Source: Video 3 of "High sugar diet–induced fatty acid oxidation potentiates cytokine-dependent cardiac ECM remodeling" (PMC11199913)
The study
The authors rear adult flies on a normal diet (0.15 M sucrose) or a high sugar diet (1 M sucrose), alter genes in the pericardial cells beside the heart, and examine the matrix around the heart and how the heart beats.

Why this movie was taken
It is the normal-diet control in a set of three, with a high-sugar control and a high-sugar fly with upd3 (a cytokine gene) knocked down in pericardial cells. This fly carries the driver alone (dot-Gal4; tub-Gal80ts). Semi-intact adult female, opened, with neighbouring pericardial cells and fat removed to expose the heart tube; second heart chamber filmed. Bright-field, greyscale, no fluorescent marker; 20x water immersion lens. Single panel with black borders; no labels, clock or scale bar. Captured at 100 fps for 10 s; the file has 300 frames, many repeated, so the exact frame interval is unsure.

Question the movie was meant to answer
How do the heart tube walls move over time in a control fly on normal food, and how fast and how regular is the beat?

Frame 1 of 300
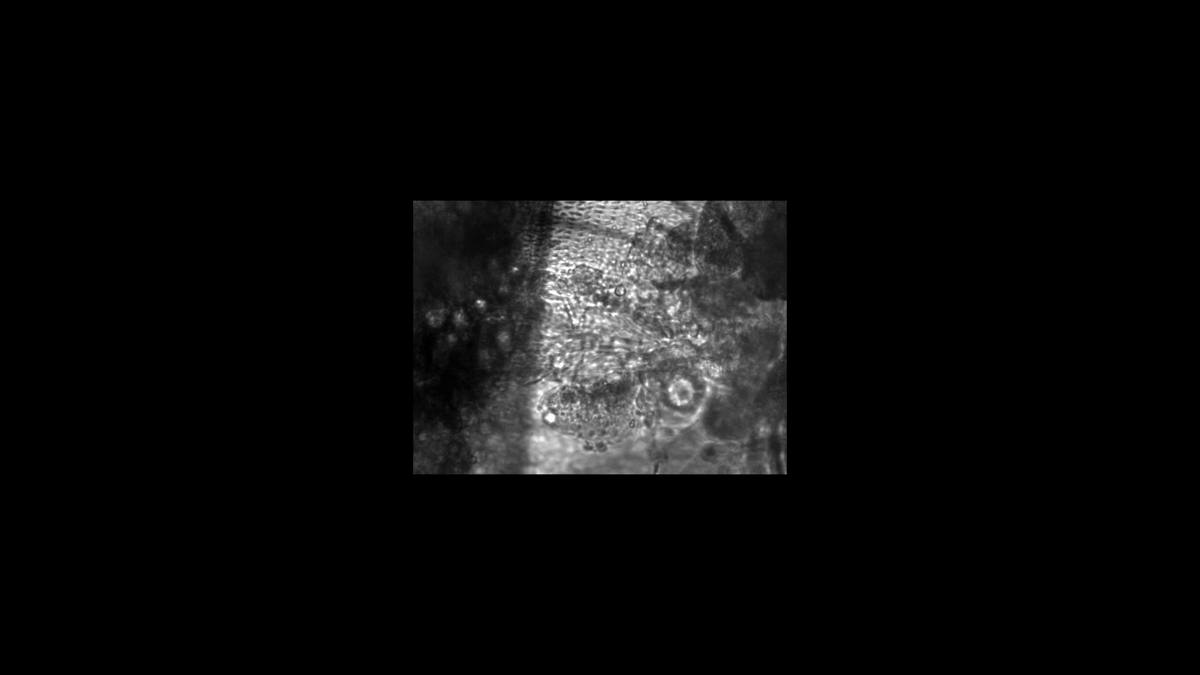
The adult fly heart is a tube, one layer of paired cardiomyocytes thick, lying under the dorsal abdominal cuticle. Its mostly circular myofibrils squeeze the lumen to propel hemolymph, and between contractions wall recoil, with the matrix and alary muscles as tethers, reopens it so that hemolymph can refill through the valved ostia. The beat is myogenic, so an opened fly can keep beating without input from the central nervous system. Pericardial nephrocytes flank the tube, filtering hemolymph and secreting matrix and signals. The study asks whether diet and nephrocyte-derived upd3 alter that matrix and the beat. This driver-only fly on normal food supplies the reference rate, rhythm and wall excursion.

In this frame, fine, roughly lengthwise fibres run along the heart region and converge toward one end, probably myofibrils of the heart and its ventral longitudinal muscle layer. Beside them sit a large granular cell or cell cluster, and a rounded body with a bright ring that may surround a nucleus; both are probably leftover pericardial or fat cells. The patterned cuticle lies behind. With unstained tissue overlapping, the two walls are not cleanly separable, so one frame cannot tell whether the chamber is contracted or relaxed. Only its motion will show that.

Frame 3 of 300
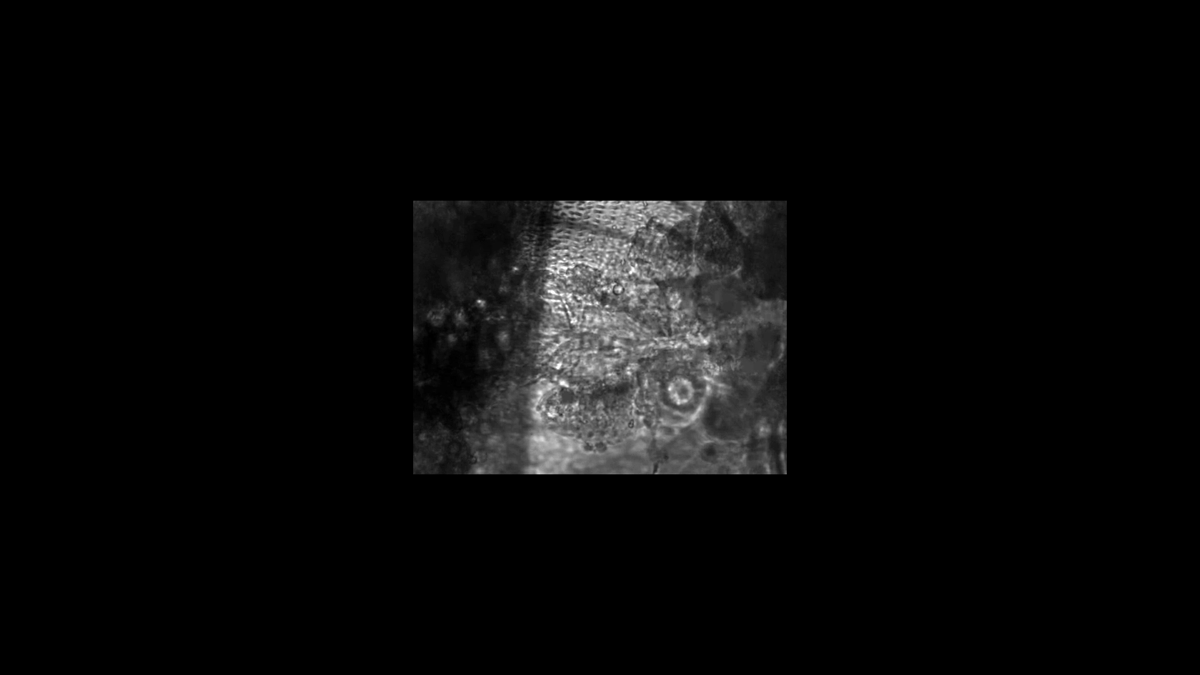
The heart is beating, and the part of the beat seen here is probably relaxation. The flanking tissue opposite the ringed body draws away from the fibre layer while the heart margin beside the ringed body shifts the other way, so the two sides part, as expected when wall recoil reopens the chamber. More of the shift falls in the first step than in the second, and the fibres begin to draw into a narrow neck at their convergence. A small droplet lying on the tissue is carried along, while the patterned cuticle stays put, so this is local muscle motion, not movement of the whole preparation.

The granular cell shifts with the fibres. Its bright inclusion dims, but the whole picture darkens too, so only part of that need be a tilt or change of depth. The ringed body moves less. Both cells are probably tied to the heart through matrix or muscle fibres, with different amounts of slack.

Recoil after cross-bridges detach is the simplest cause. The moving margins are not clean lumen walls, so the phase is a probable reading, and rate or regularity needs repeated cycles.

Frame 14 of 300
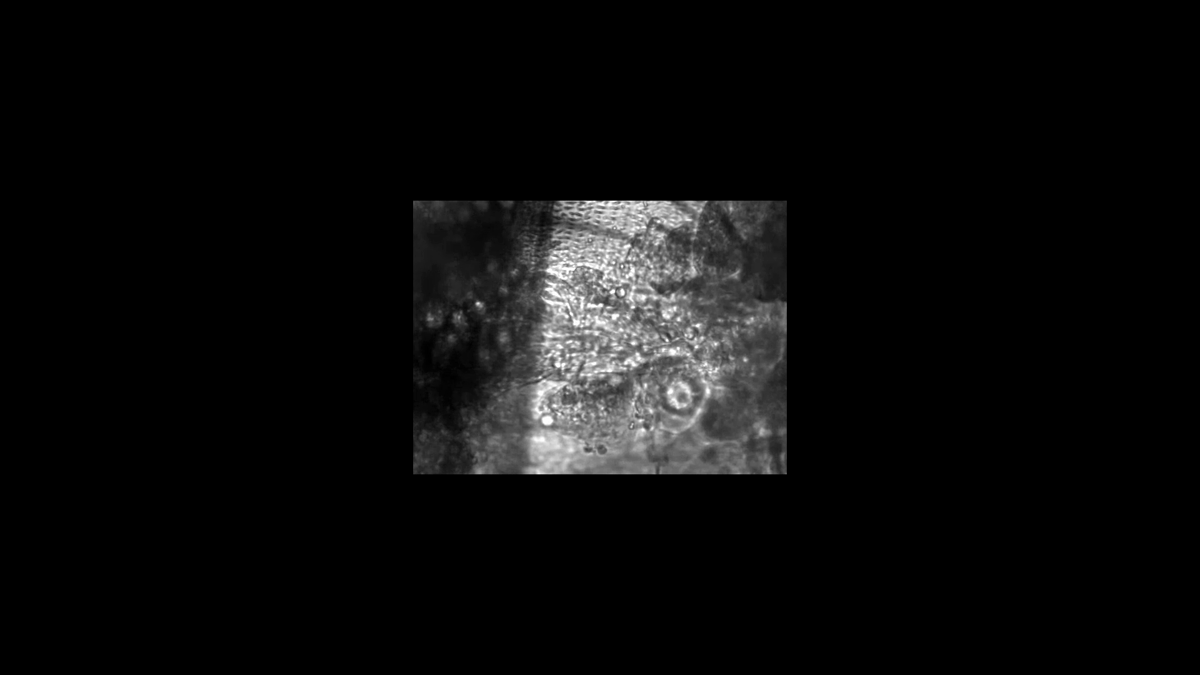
The heart settles, rests and then contracts. The fibres finish drawing into their narrow bright neck over the first few frames and keep it through about frame 11. At frame 12 the tissue begins to shift, and by 14 the neck is lost. In that stroke the flanking tissue opposite the ringed body moves in and the margin beside the ringed body ends by shifting toward it, so the two sides close on each other. This fits cardiomyocytes shortening around the lumen and makes the neck-shaped hold the relaxed state, though the lumen itself is not outlined.

The ringed body is not fixed: the stroke pushes it away from the heart, nearly as far as the droplet travels, while the cuticle hardly moves. The heart therefore probably swings sideways as it narrows. The granular cell's inclusion enlarges again, which supports a tilt or change of depth as the heart pulls on the cell.

The onset takes only two or three frames, so the cardiomyocytes are probably activated nearly together, as gap-junction coupling and calcium release would allow.

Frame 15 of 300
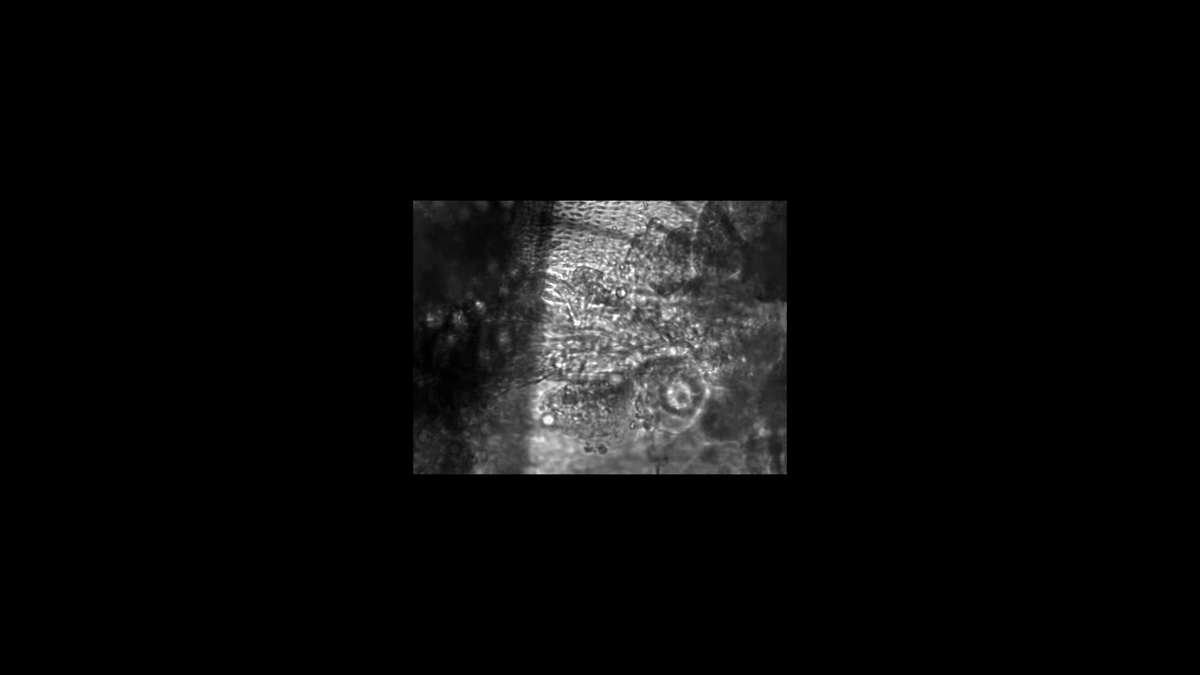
The heart is still contracting: the stroke carries on through this step, with smaller displacement than at its onset. The fibre layer slides lengthwise toward the end where its fibres converge. It moves furthest at the opposite end and least at the convergence itself, so this stretch is gathered up along its length. At the convergence the motion is mainly crosswise: the flanking tissue moves in a little more, the thin margin at the pale cleft sinks slightly, and the margin beside the ringed body shifts slightly the other way. The cuticle stays put.

This uneven slide fits shortening along the heart's axis as well as around it. The ventral longitudinal muscle could do this, or contracting cardiomyocytes further along could draw this stretch toward them through shared matrix. The droplet and the granular cell follow by a similar amount, so they are probably well coupled to the fibres during the stroke. A change of depth at the cleft remains possible, and lengthwise sliding does not measure lumen diameter.

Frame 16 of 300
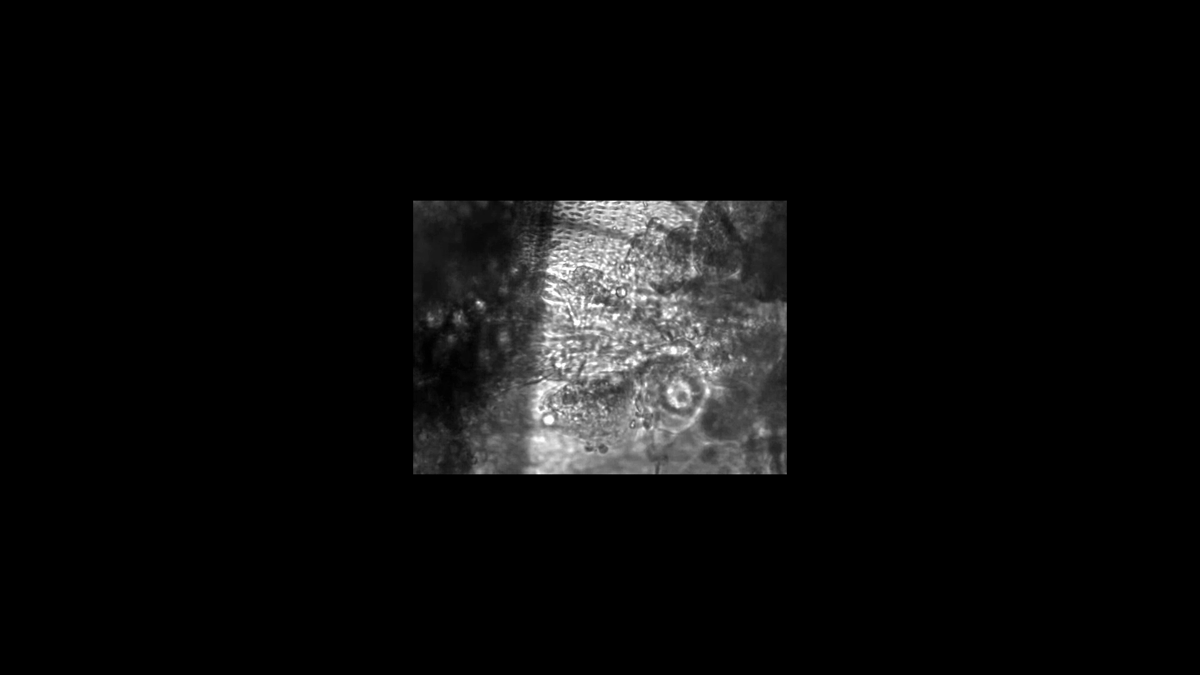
The heart stays contracted, but it begins to swing back. The flanking tissue, the margin beside the ringed body and the ringed body itself all shift together by about the same small amount, reversing the sideways push of the stroke, so the gap between the two sides hardly changes. The fibres keep their arrangement, and the neck has not begun to re-form.

Cross-bridges are therefore probably still holding this stretch short, while its tethers, or neighbouring stretches of heart that are already letting go, pull it sideways. Alary muscles and matrix could supply that pull, though nothing here identifies its source. The granular cell scarcely moves, which fits a slacker attachment.

Fibre detail looks crisper, but the whole picture, stationary tissue included, also brightens, so this is not evidence of stronger contraction.

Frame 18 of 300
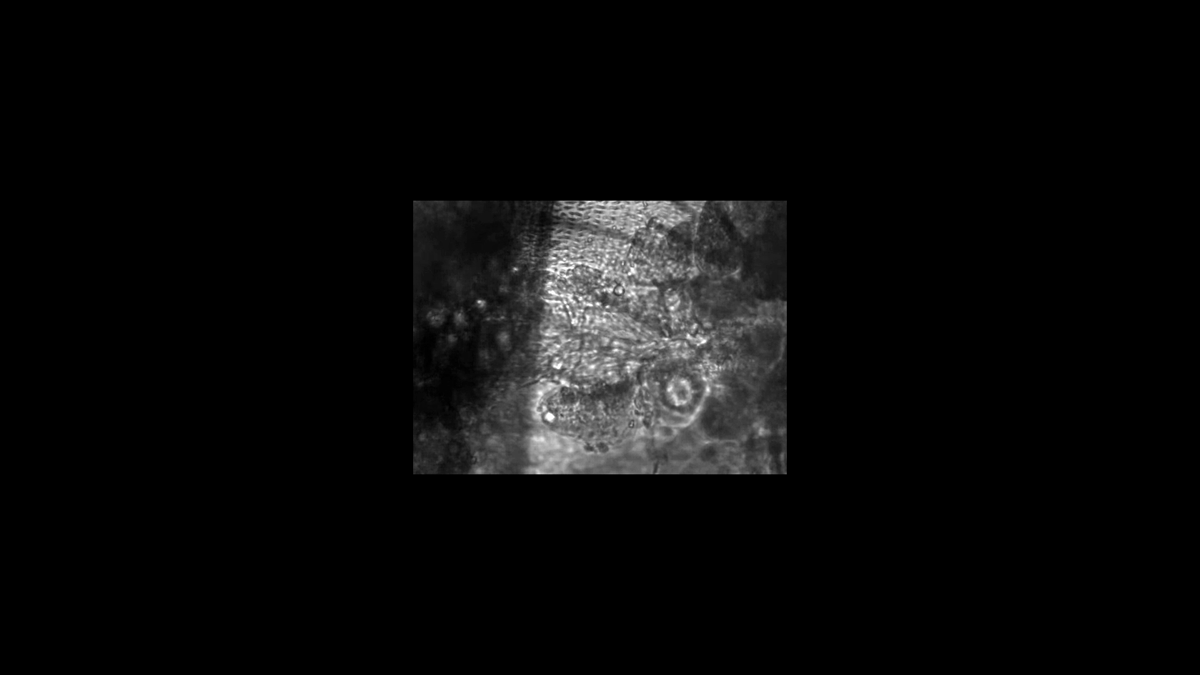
The heart relaxes. The flanking tissue opposite the ringed body draws back first and uncovers a pale oval body; the margin beside the ringed body then moves the other way, so the two sides part. The fibres sweep back toward their convergence, and by the end the narrow bright neck is partly rebuilt. The ringed body swings back toward the heart along with this, undoing the push of the stroke, while the cuticle stays nearly fixed.

The heart left its neck shape and is returning to it within about five frames, against roughly ten for the preceding hold. If 300 frames span the 10 s recorded, that is a contraction near 0.16 s. In another study wild-type flies spent about 0.21 s in systole and 0.39 s in diastole [PMC3542070], so both the duration and the closing and parting of the two sides point to the excursion as systole.

Falling calcium and cross-bridge detachment probably let matrix and muscle recoil reopen the chamber. Lumen width itself remains unmeasured.

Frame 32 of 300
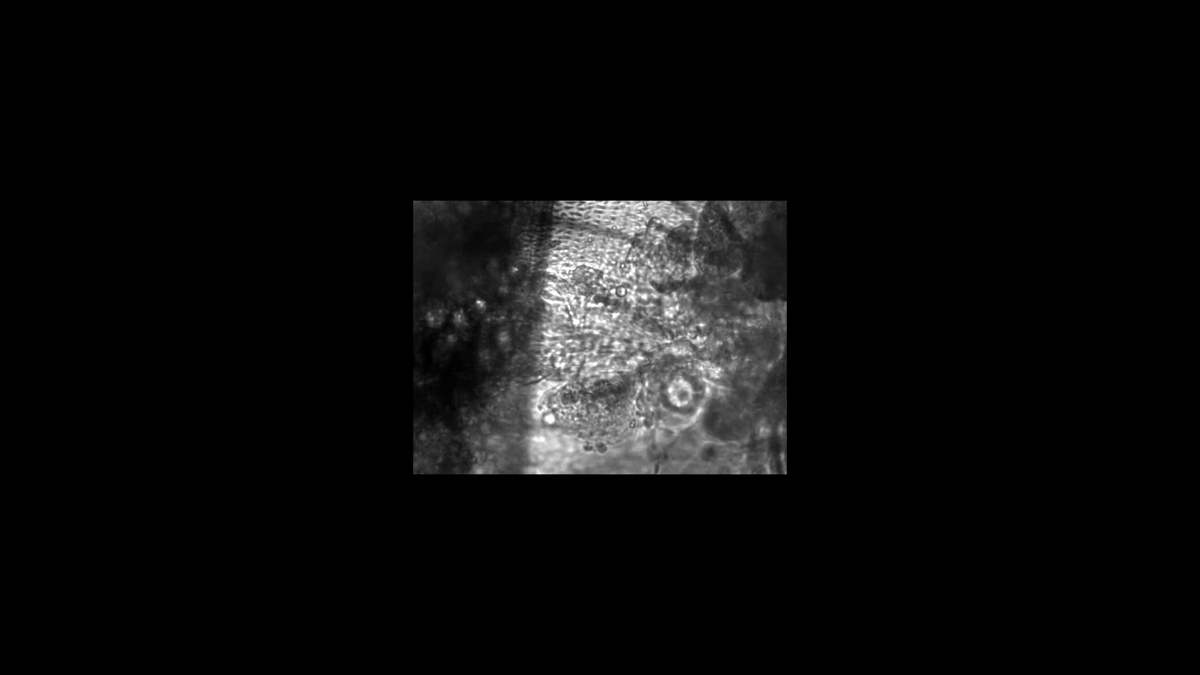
The heart completes one cycle and contracts again. The fibres finish rebuilding their narrow neck early on, and smaller settling continues for several frames before they hold it. Near frame 28 they abruptly lose it. The flanking tissue opposite the ringed body then moves in toward the heart while the margin beside the ringed body shifts to meet it, as expected if shortening cardiomyocytes draw both sides inward. This repeat strengthens the reading of the brief excursion as systole and the long neck-shaped hold as diastole, though lumen width is still unmeasured. At the very end the tissue may be starting to ease back.

The granular cell's inclusion shrinks during the hold and enlarges with the stroke, beyond the flicker of the whole picture, so the cell's tilt or depth probably follows the beat.

Successive strokes begin about 15 frames apart. If 300 frames span 10 s, that is roughly 2 beats per second, but one full interval cannot show regularity.

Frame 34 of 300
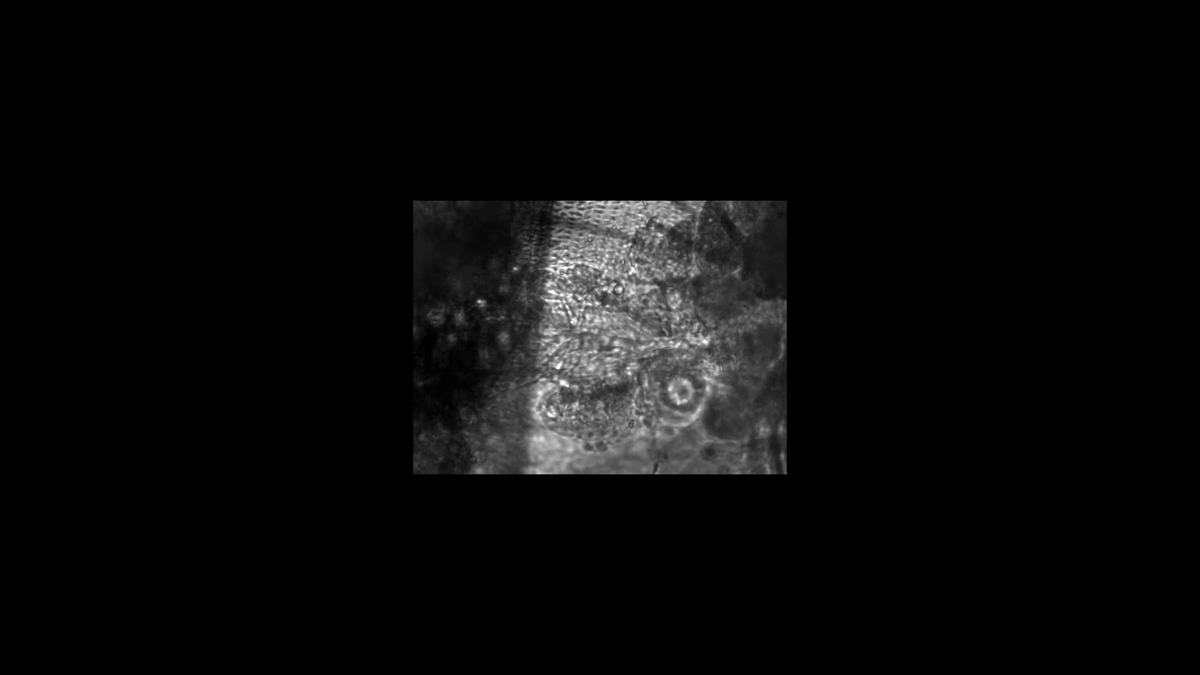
The heart relaxes, repeating the return of the first complete beat. The flanking tissue opposite the ringed body draws back and uncovers the pale oval body as the margin beside the ringed body moves the other way, so the two sides part; then the narrow bright neck re-forms. The ringed body swings back toward the heart in the same steps.

The granular cell lags. It has come back only a little when the fibres have covered most of their return, and its inclusion fades only as the neck forms. That delay suggests attachment through compliant matrix rather than a rigid link.

Probably calcium is being pumped out of the cardiomyocyte cytosol, largely into the sarcoplasmic reticulum, so cross-bridges detach and stretched matrix and alary muscles pull the wall outward. The frames show only the recoil, and lumen width remains unmeasured.

Returns fall near frames 1, 17 and 33, about 16 and 15 frames apart. That hints at a regular rhythm, but two intervals cannot establish it.

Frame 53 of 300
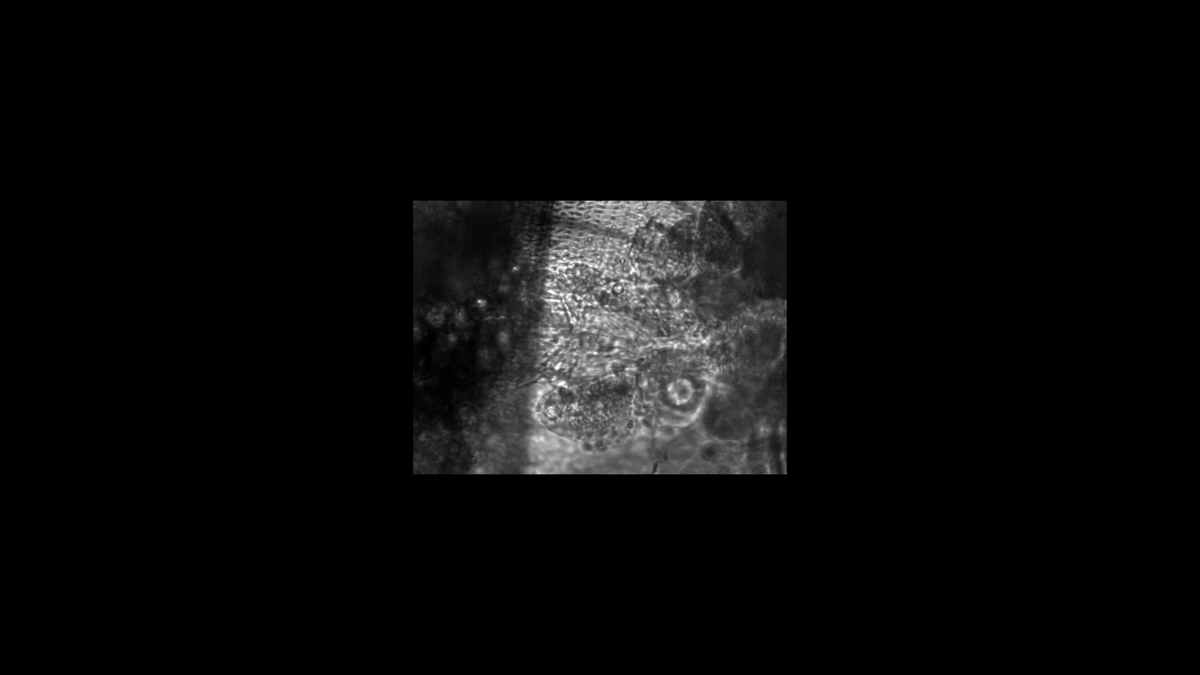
The heart rests, makes one more stroke and relaxes again, completing a cycle like those before. The fibres keep their narrow neck for roughly ten frames. They begin to move at frame 44 and lose the neck by 45–46 as the flanking tissue and droplet are drawn in. By about frame 50 the neck has largely re-formed, and it is settling now. The granular cell's inclusion is still large at frame 50 and shrinks afterwards, again behind the fibres. Its apparent brightening before the stroke is small and partly shared by the whole picture, until the step in which the tissue itself begins to move.

The return to the same neck suggests that elastic matrix and alary muscles reset the wall, while ionic pacemaking in the cardiomyocytes probably sets the pause.

Returns now fall near frames 1, 17, 33 and 49, so the rhythm looks steady, at roughly 1.9 beats per second if 300 frames span 10 s.

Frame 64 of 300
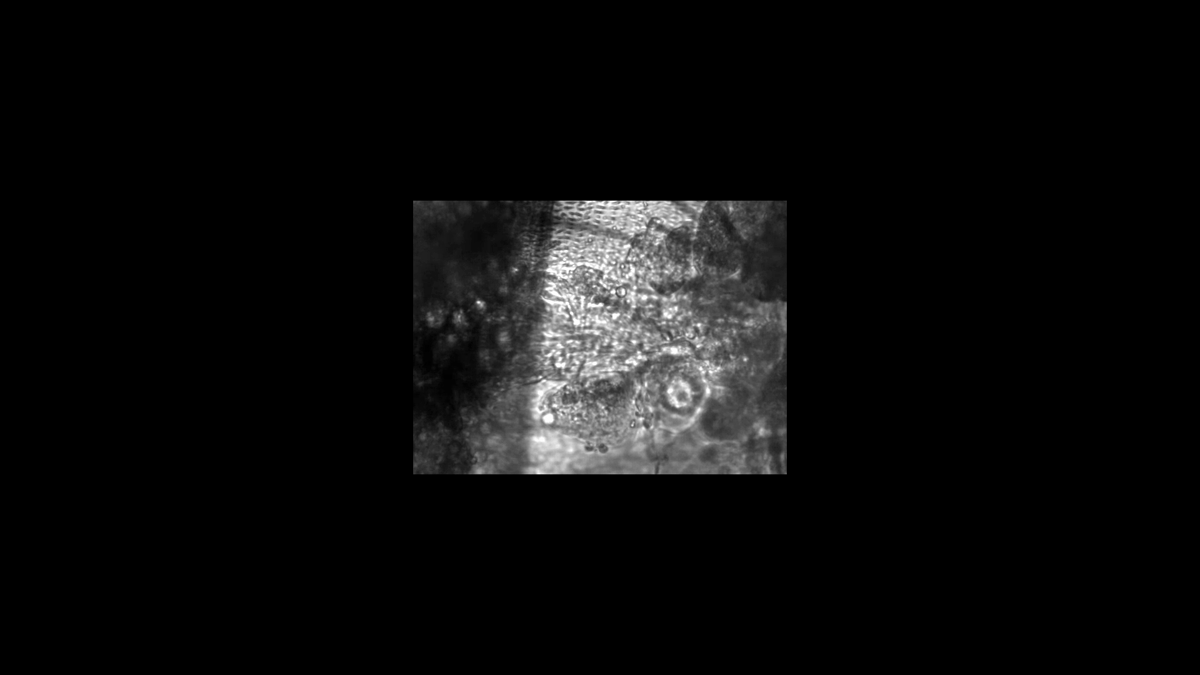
The heart rests for about seven frames more and then contracts. From frame 53 to 59 the fibres keep the relaxed neck. At frame 60 the tissue begins to shift, and by 61–62 the neck has given way while the flanking tissue and the margin beside the ringed body close on each other. Little more narrowing follows, so cross-bridges are probably holding tension. In the last step the two sides and the ringed body shift together without parting, as in the earlier swing-back before relaxation.

The granular cell's inclusion brightens through the hold by somewhat more than the whole picture does, then sharply at stroke onset. A slow tilt as the cell creeps back through viscoelastic matrix, or slow filling, could do this, but brightness near the display limit is a poor measure, so I give it little weight.

Strokes now begin near frames 13, 28, 45 and 61, a fairly even spacing of 15–17 frames.

